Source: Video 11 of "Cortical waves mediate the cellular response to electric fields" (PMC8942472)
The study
The authors electrically fuse Dictyostelium discoideum cells into giant cells, up to ten times the diameter of a single cell, so that waves of actin and signalling activity at the cell cortex can be followed separately from movement of the whole cell. They film them with and without a constant electric field, on flat or nanoridged surfaces.

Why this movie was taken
It shows the dorsal membrane (in the paper's two-plane imaging, about 6 µm above the surface contact) of a giant cell on a flat surface. Smaller single cells can also be in the field. The one grey channel is limE-RFP, which reports filamentous actin. Spinning-disk confocal, one image every 10 s; the printed clock (read as min:s) runs from 00:10 to 63:20. Per the caption, a 20 V/cm field was applied at 5 min with the cathode (−) on the left, and reversed at 30 min; the printed label gives the field state and its + to − direction. Scale bar 10 µm.

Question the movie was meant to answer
Do the location and movement of F-actin at the dorsal plane change when a field is applied and reversed, and if so, how and when?

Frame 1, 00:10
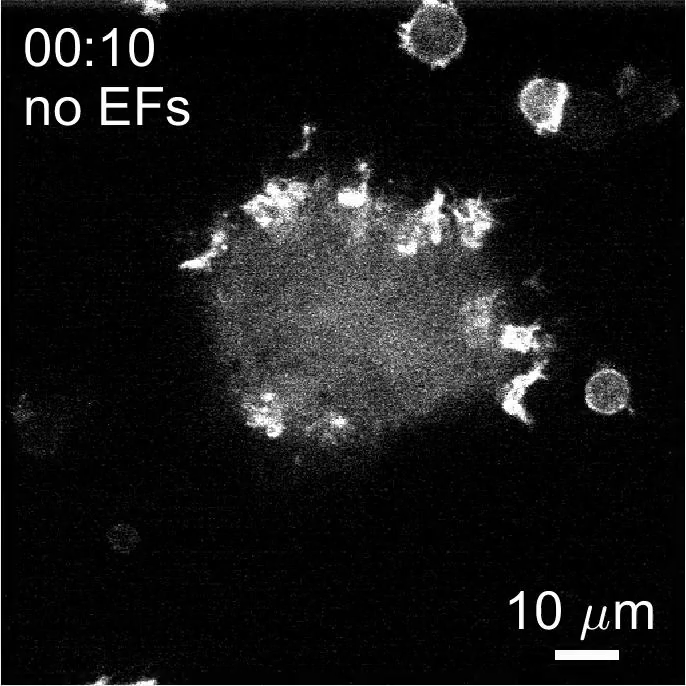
The giant cell is several Dictyostelium cells fused into one cytoplasm under a continuous cortex, here about 50 µm across beside single cells of roughly 7-10 µm. LimE-RFP binds F-actin, so bright patches mark dense filament networks, while the dim, even interior is mostly unbound probe in the cytosol. From other work, such patches arise when an excitable Ras/PI3K network fires locally and drives Arp2/3-dependent branching; slower inhibition then shuts them down, so activity travels as waves or pushes out protrusions. In a normal-sized cell, one wave can span the whole front and is hard to separate from migration; the giant cell has room for many.

Without a field, the cell is already active at several sites at once. F-actin is concentrated in separate ragged clusters around the margin, along the upper edge, on the right flank and at the lower left, with little on the central dorsal surface. Some project outward, so they are probably ruffles or protrusions, and the ring-like ones may be macropinocytic cups. The upper edge has more, but no single front dominates. Single cells often exclude the rest and crawl toward the cathode in a field; the test is whether 20 V/cm can bias these scattered sites, and how quickly reversal redirects them.

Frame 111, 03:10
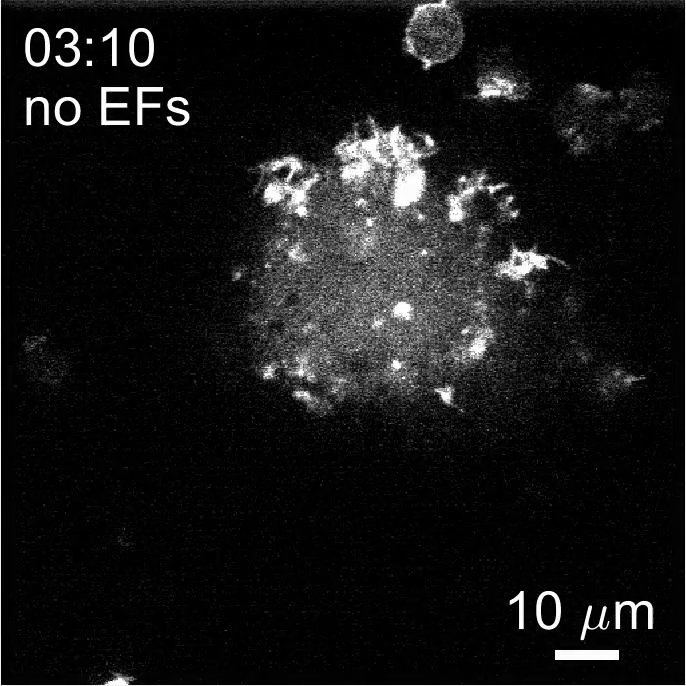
With no field, the giant cell keeps rebuilding its F-actin sites around the margin, and they change independently. The right-flank cluster strengthens until about 01:40, then breaks into smaller patches and weakens. Patches along the upper edge spread outward and, by 02:40-03:10, form a broad ruffled crown. This fits local excitable firing followed by inhibition, with neighbouring sites merging or dying out on a scale of a minute or so; the probe does not show the signals behind it.

The lower and left margins withdraw by about 7 µm while the upper edge advances by as much, so the cell's section at this height shifts upward and narrows. A companion recording of the same cell at its substrate contact shows the lower and left edges withdrawing by a similar amount, so migration explains most of this. The spontaneous bias runs largely across the coming field axis, a useful baseline.

From about 02:10, compact F-actin spots appear over the formerly quiet centre. They may be small dorsal projections, endocytic structures or new firing sites; none has spread into a wave.

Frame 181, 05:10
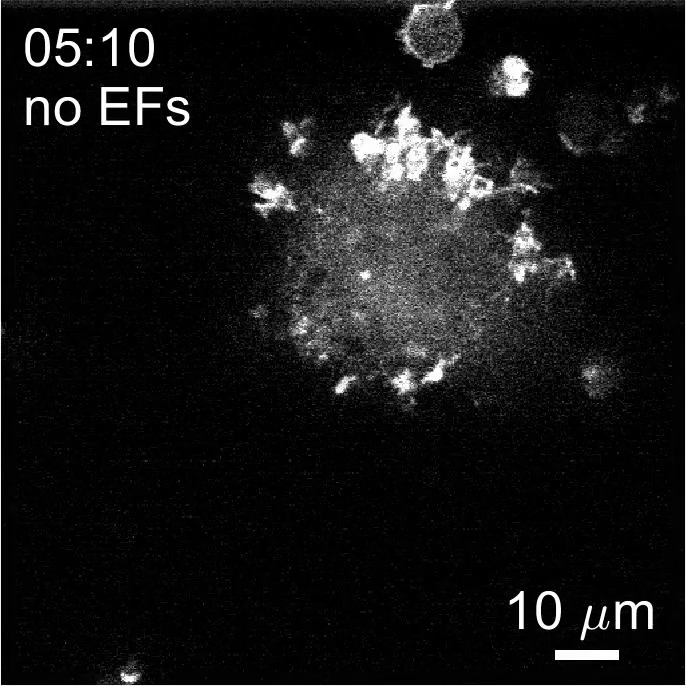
The giant cell is still in its field-free state, as the printed label reads "no EFs" even at 05:10, and its upper edge holds a dominant F-actin zone. Filaments inside this zone are constantly rebuilt: the ruffled crown gathers into a dense patch around 04:10-04:50, then spreads rightward by 05:10 and almost joins its neighbour in a broad arc. Individual ruffles turn over within tens of seconds while the active region lasts the full two minutes, so local Ras/PI3K activity probably keeps re-firing there. Small loops in the arc may be macropinocytic cups.

The central spots mostly vanish by 03:50 without starting waves, which favours transient dorsal projections or endocytic structures. The left cluster shrinks, though a small new site appears above it.

The cytoplasmic section shifts a few micrometres rightward, so the spontaneous bias now points partly toward the future anode. A cathodal response would have to overcome it.

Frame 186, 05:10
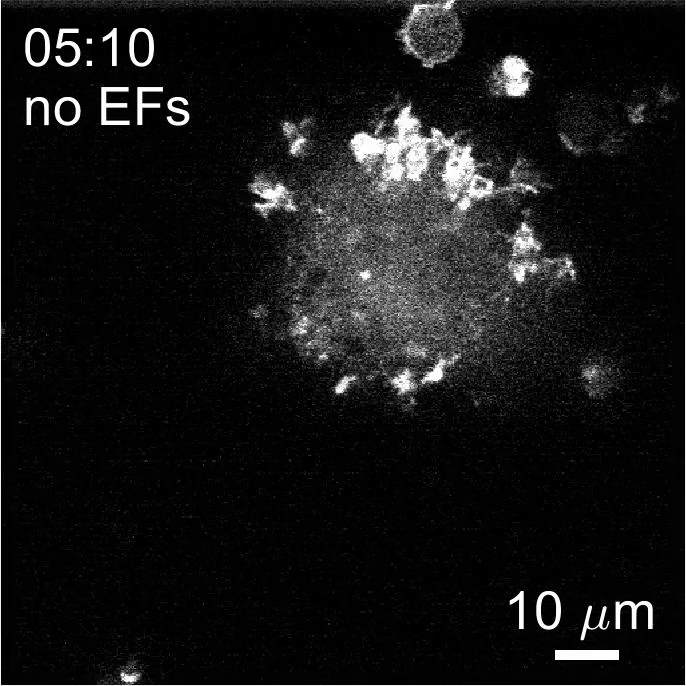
The giant cell shows no change here because both frames carry the clock 05:10 and have the same pattern down to the finest ruffles. In a cortex that rebuilds its ruffles within tens of seconds, such an exact match means the same moment is shown twice. It is not evidence that actin has paused, or that the cell has failed to respond to a field.

The cell is still in its field-free state, as the label shows, so this remains a baseline. F-actin is densest along the upper edge, with smaller sites on both flanks and several short, bright patches along the lower margin. The left side, which will face the cathode, therefore already has some active sites before the field, so a real response must appear as sustained growth or recruitment there, or as loss on the right, not just as F-actin being present. One compact spot is still visible over the centre, with no wave around it.

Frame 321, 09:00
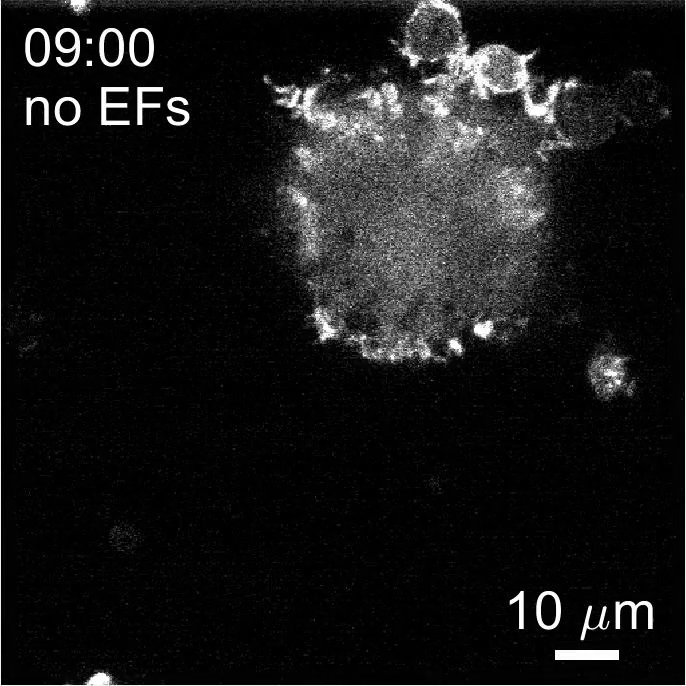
The giant cell still redistributes its F-actin without a field: the label reads "no EFs" at 09:00, so the field comes on later than the caption's 5 min.

The upper crown breaks into separate sites by 05:20-05:50. Activity then shifts: the right-flank arc is strong until about 06:30 and fades to a diffuse patch, an upper-left cluster builds by 07:10, and another site flares beside the neighbouring single cell around 08:20, then weakens. This fits local firing, inhibition and re-firing, with no site lasting as the sole front. By 09:00, an F-actin band about 10 µm long lines the left margin, so cathode-side actin can arise spontaneously.

The sudden widening between 05:10 and 05:20 is a focus drop rather than spreading: several single cells fill out in the same ten seconds, and the companion basal recording of this cell comes into focus at the same step. Part of the crown's break-up reflects this lower section. Afterwards, the lower margin withdraws about 5 µm and the upper edge advances, again across the field axis.

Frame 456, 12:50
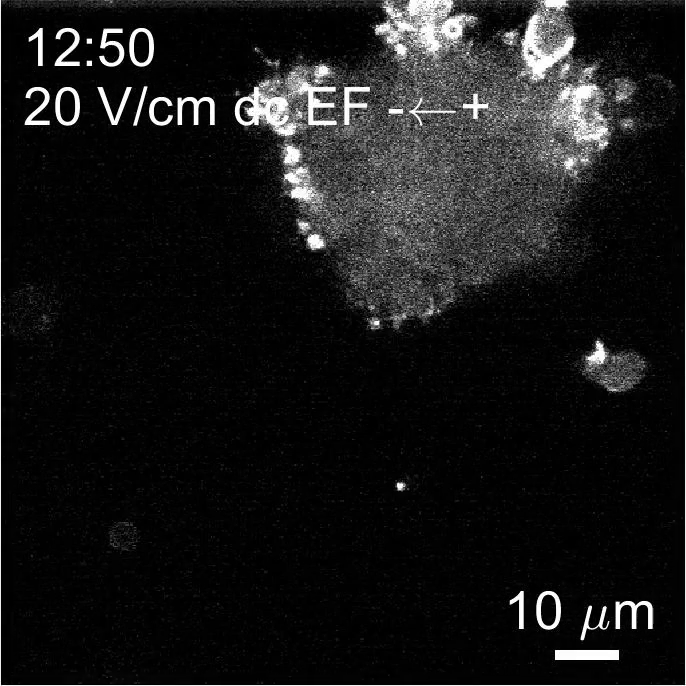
The cathodal field is now on, the label switching between 09:50 and 10:00, and the giant cell shows no clear F-actin bias after nearly three minutes. The cathode-facing margin keeps a row of patches through 12:50, brightest around 11:00, but they were already building at 09:40, so the field need not have started this site. Away from the upper contacts, F-actin is divided almost evenly between the two halves by 12:40.

On the anode side, the right-flank patch flares at 10:50-11:10, fades by 12:10 and is gone by 12:50, leaving a smooth lower-right margin. The strong cluster at the upper-right corner has another cause: from about 11:30 F-actin curves around a weakly labelled neighbouring cell about 8 µm wide, nearly encircling it by 12:10. This looks like a contact or phagocytic cup, which local Ras/PI3K and Arp2/3 activity could sustain whatever the field does.

The lower end narrows and withdraws about 5 µm. The broader section and stronger actin at 12:50 appear within ten seconds, with the focus dropping. The cell is therefore reshaping mainly across the field, without clear cathodal migration yet.

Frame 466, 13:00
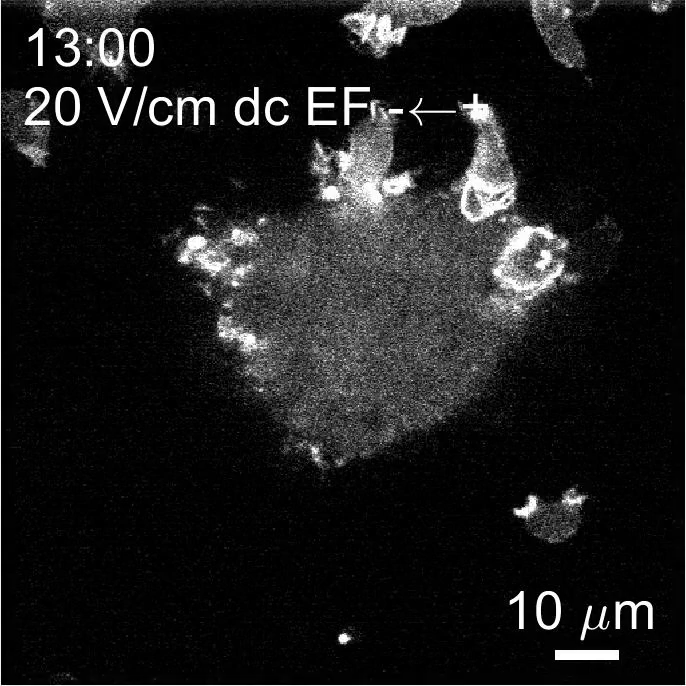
The giant cell has not jumped toward the cathode: the separate single cell and an isolated bright spot move by the same roughly 9 µm left and 23 µm down, so the field of view was shifted. Relative to them, the giant cell's body barely moves, though its lower tip may withdraw another 2 µm.

F-actin is reorganising locally rather than shifting to one side. The ragged anode-side cluster is now a closed ring about 9-11 µm across. It sits where F-actin had been curving around the nearer of two weakly labelled neighbours, with the farther neighbour still just outside it, so it probably marks a cup wrapped around that cell rather than a field-driven front; a macropinocytic cup is less likely. Arp2/3-driven assembly can evidently still run strongly there after three minutes of field. On the cathode side, the upper cluster spreads slightly outward, but the row below loses its lowest patches.

Part of the upper crown lies where an elongated body, either a neighbouring cell or a large protrusion, meets the giant cell. Contact may therefore help sustain actin there, competing with the field's bias.

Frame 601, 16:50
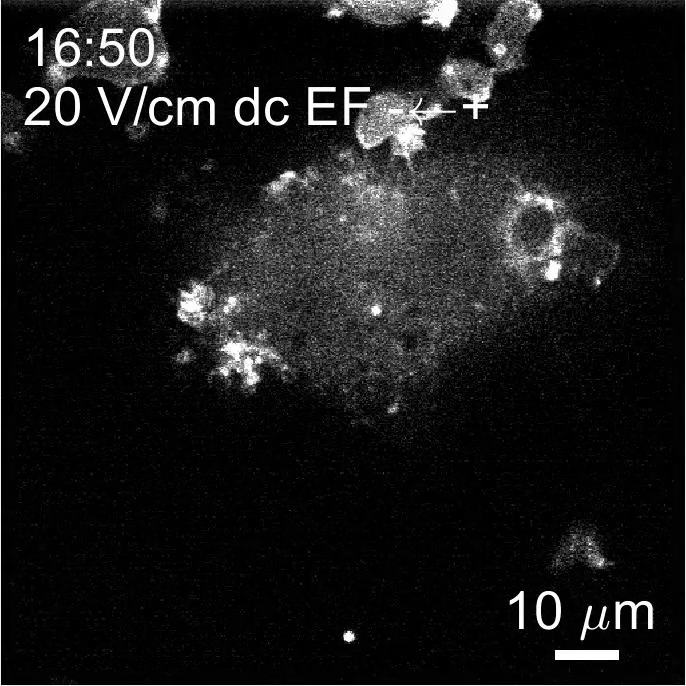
Almost seven minutes into the field, the giant cell's dorsal F-actin leans toward the cathode, with nearly two-thirds of it in that half away from the upper contacts, although its body has not moved that way. The cathode-side sites turn over instead of simply persisting: the upper patches fade by about 14:20, then new activity builds lower on the same flank from 14:50 into two dense, ruffled clusters. Repeated local Ras/PI3K firing there could explain this. At the substrate the picture differs: the companion basal recording shows the contact area spreading about 8 µm toward the anode beneath broad actin waves.

The anode-side ring smooths by 14:50-15:30, then dims unevenly by 16:50. Its interior is about as bright as the cytosol and well above the medium, so it does not look like a fluid-filled lumen. It has also lasted almost four minutes, whereas macropinocytic cups in single cells live about 30-130 s (PMC7614961). A cup around the weakly labelled neighbour fits better. Its actin does not spread into a wave.

The elongated bodies at the upper edge separate from it, so they were neighbouring cells, and most actin at those contacts disappears. Contact loss may therefore contribute to the shift. The lower margin withdraws another 5-7 µm while the upper edge advances, still across the field.

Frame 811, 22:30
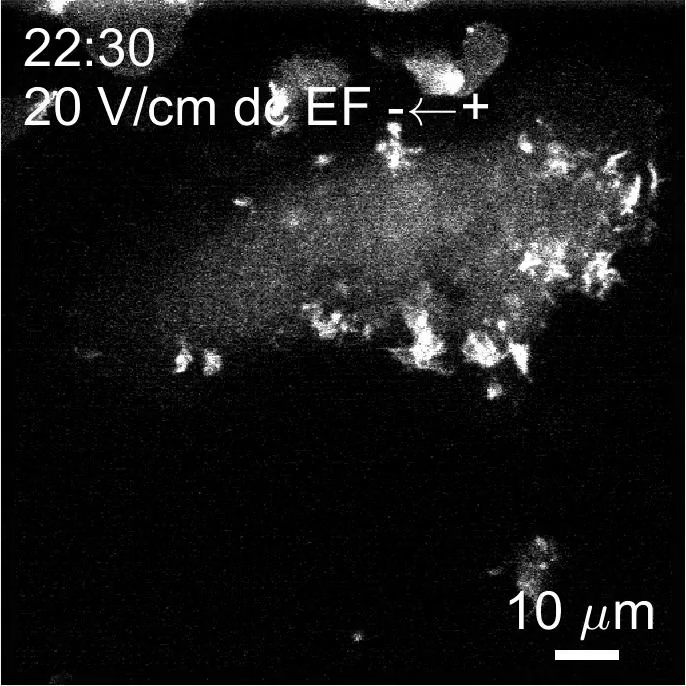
The giant cell's F-actin bias toward the cathode does not last. After more than 12 minutes of field, most F-actin at this height lies on the anode-facing flank and nearby lower margin. The cathodal clusters spread out by 18:50 and shrink to two small patches by 22:30. Meanwhile, a new cluster forms on the previously quiet lower margin by 18:50, and from 21:40 the lower and anodal sites multiply into dense ruffles, with curved sheets at the anodal tip. Local Ras/PI3K networks there are probably still firing freely, so the earlier cathodal lean was a passing fluctuation or a weak bias.

The ring loses its interior and breaks into patches between 17:10 and 17:50. Whether the wrapped neighbour was released, overridden or taken in cannot be told.

The cell's section lengthens along the field axis: the anodal margin extends several micrometres and the cathodal end tapers. The companion basal recording shows broad actin-rich lamellae at both ends by 20:40, the larger one facing the anode, so a cathodal front is indeed hidden below this plane but does not yet dominate. The wider section and sparser actin at 20:30-20:40 mostly reflect a focus drop.

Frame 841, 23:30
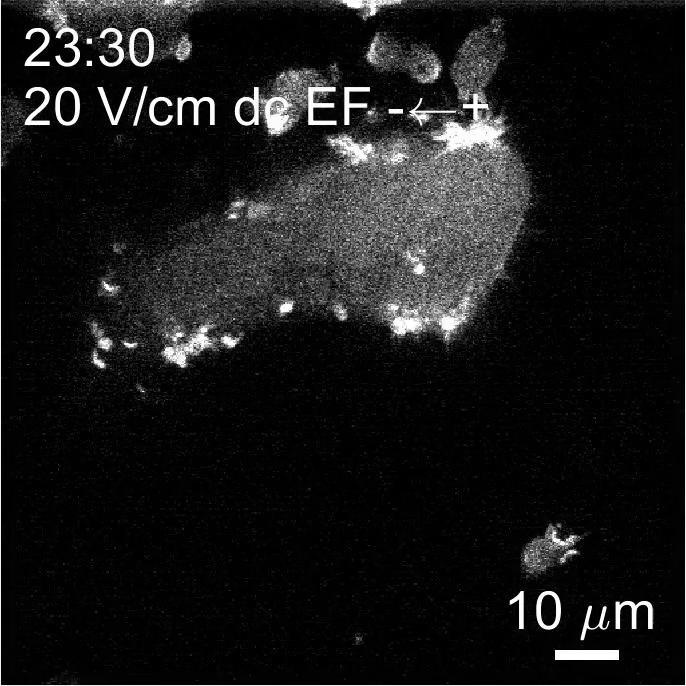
The giant cell pulls in its anode-facing side and clears that margin of F-actin, its clearest field-aligned response so far, about 13 minutes after field onset. The withdrawal is fast: the anodal edge moves about 16 µm toward the cathode in one minute, and about 10 µm of this comes by 22:50, while a continuous F-actin band still lines it. The band is lost only between 23:00 and 23:10, leaving a smooth edge that withdraws further. It now behaves like a rear, probably through detachment and myosin II contraction, with actin firing lost afterwards at this margin rather than causing the first retraction. Firing has not stopped in that half as a whole, since the companion basal recording still shows actin wave rings beneath it at 23:30.

At the cathodal end, the small lower site widens into a row of patches, and new ones appear at the tip by 23:20-23:30. The basal recording shows a lamella already there, so this is probably an existing front thickening into this plane.

Polarisation is incomplete: F-actin stays dense at the upper anodal corner, where a neighbouring cell touches it, and a shrinking lower cluster persists.

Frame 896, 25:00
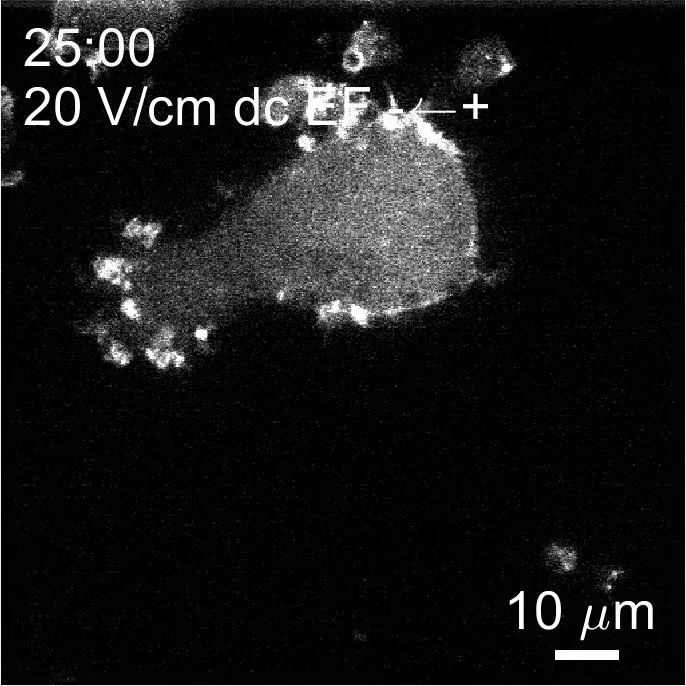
The giant cell is forming a front and rear along the field axis, with F-actin assembly building at the cathodal end while the anodal side is pulled in. At the cathodal tip, the row of patches becomes an arc of larger, partly ring-shaped ruffles by 24:30, probably through repeated Ras/PI3K firing there. The smooth anodal margin withdraws another 7 µm or so, whereas the tip gains only 1-2 µm, so the section shortens. The dim tip is a thin lamella that, in the companion basal recording, reaches only a few micrometres farther and does not advance, so rear retraction rather than a spreading front drives the change.

The lower anodal cluster disperses by 24:30, leaving a thin F-actin line along that edge by 24:50. This looks like contractile cortex rather than branched ruffles, probably with myosin II, and a small tuft left at its corner may be a retraction fibre. Polarity is still mainly a feature of this height: the basal recording shows actin waves beneath the anodal half at 24:10-25:00.

The upper anodal cluster resists this clearing. It persists as a band after the neighbouring cell detaches around 24:10-24:30, which weakens my idea that contact sustains it. The central spots flicker and vanish without starting a wave.

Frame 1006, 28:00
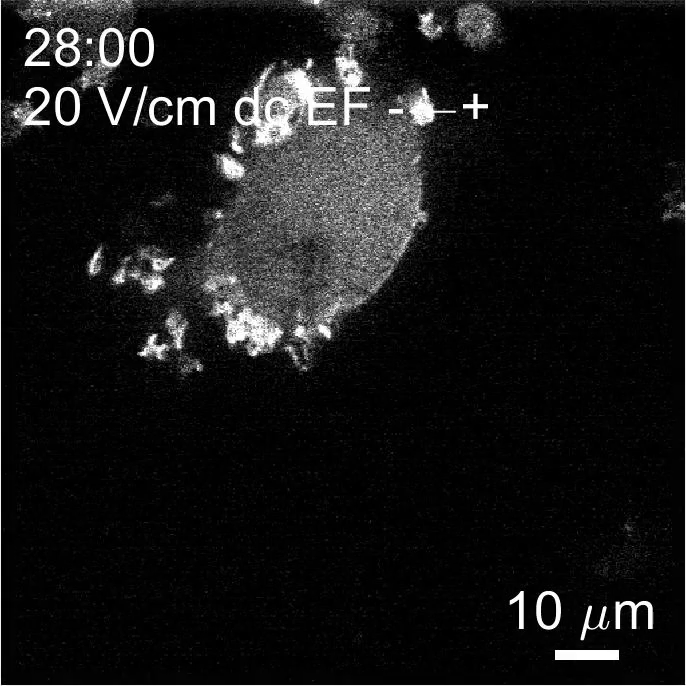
The giant cell holds its front-rear polarity along the field, now about 18 minutes after onset, with F-actin assembly confined mostly to the cathode-facing half of its margin. The anodal edge is drawn in roughly 8-9 µm. Small actin spots along it at 25:30-26:00 fade to a thin cortical line, consistent with suppressed Ras/PI3K firing and probably myosin II contraction. The upper anodal band that had resisted clearing also breaks up by about 26:00-26:30, leaving a compact tuft at that corner.

The cathodal tip barely advances, but its ruffles keep turning over. The dim cytoplasm linking them to the body fades until they look like islands at 28:00. The lamella between them has probably thinned below this plane, which strengthens the hidden-front idea.

Firing is still not limited to one front. The lower cluster, which had seemed to be dispersing, grows from 26:00 into a dense ruffled mass and shifts cathodally, while patches also build on the upper cathodal flank.

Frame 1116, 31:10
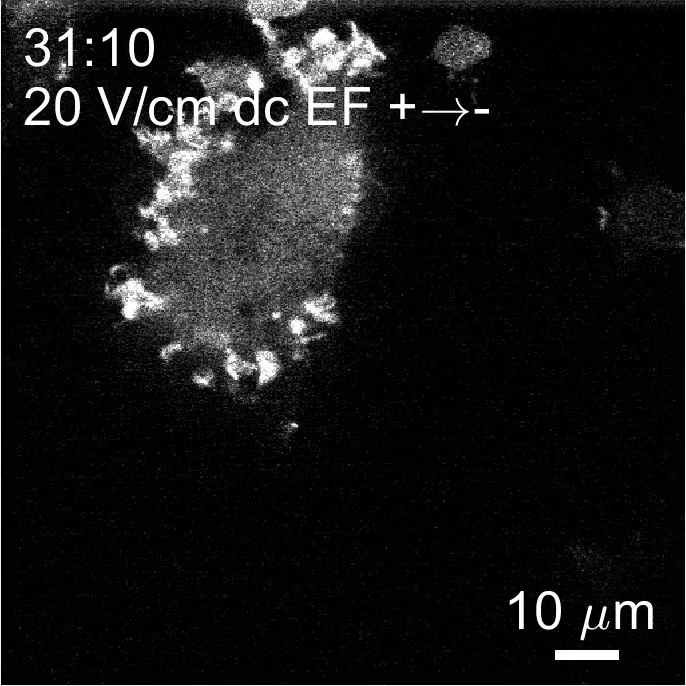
The giant cell meets a reversed field, the label switching between 29:50 and 30:00, but about a minute later its old polarity largely persists. Before the switch, cytoplasm fills the gap behind the isolated ruffles at the former cathodal tip, joining them to the body by 29:30-30:10. This supports a thin lamella hidden below this plane that the body then thickened into.

After the switch, the left flank, now facing the anode, keeps its F-actin. The denser row of ruffles seen there by 31:10 appears within one ten-second step at 31:00, when the focus drops, so it need not be a true gain. The opposite margin continues to withdraw, about 5 µm before 30:10 and about 4 µm after, part of it at that focus step. Local Ras/PI3K firing and rear contractility probably have to be dismantled before the axis can flip.

Small patches line the upper part of the now cathode-facing margin by 31:10, beside a weakly labelled neighbour that bulges against it from about 30:00. Contact may explain them as well as any release of inhibition. The lower cluster had already spread toward that side by 29:00-29:30, so it is not a response to reversal.

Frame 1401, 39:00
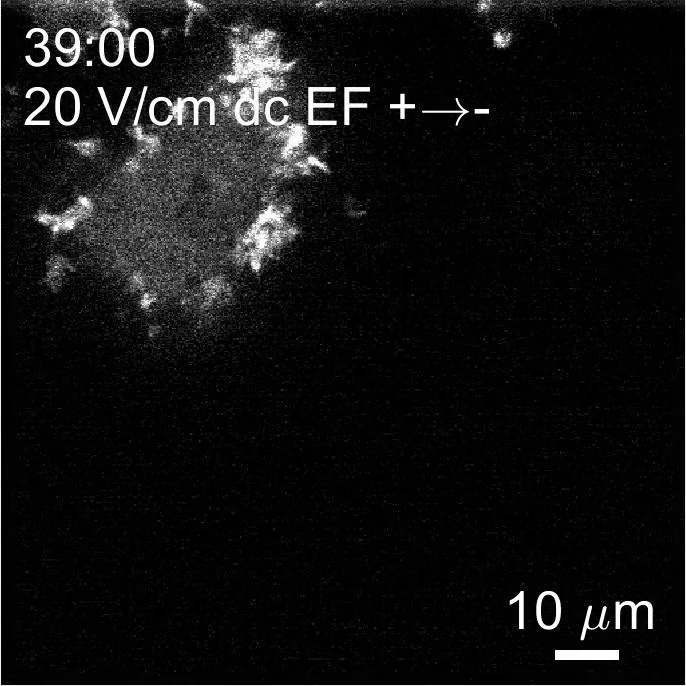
The giant cell flips its F-actin balance toward the new cathode, but only about eight minutes after reversal. Until 36:20 it keeps its old axis: ruffles repeatedly rebuild along the now anode-facing flank, while the opposite edge stays smooth and withdraws roughly 10 µm, carrying the body toward the anode. Developed single cells took about 4.3 min to move their F-actin after a reversal (PMC7500600), so this cell is slower.

Loss comes first: anode-side F-actin shrinks from about 36:30, the two sides are equal near 38:00, and by 39:00 the cathodal side has about twice as much. Neighbouring cells touch the upper cathodal corner from 32:30 on, and F-actin brightens there through 36:20; by 37:40 that corner bears a ring-like ruffle. New spots appear lower on the formerly bare edge at 37:40-38:00 and grow into a dense cluster about 10 µm long by 39:00. It is away from the upper contact, but in the companion basal recording a weakly labelled neighbour touches this lower edge within about 5 µm, so contact may have helped seed it.

New assembly within the old rear fits local Ras/PI3K firing after its suppression and contractility relax, rather than one front travelling around the cell. Actin has switched ahead of the body, which shows no clear cathodal migration yet.

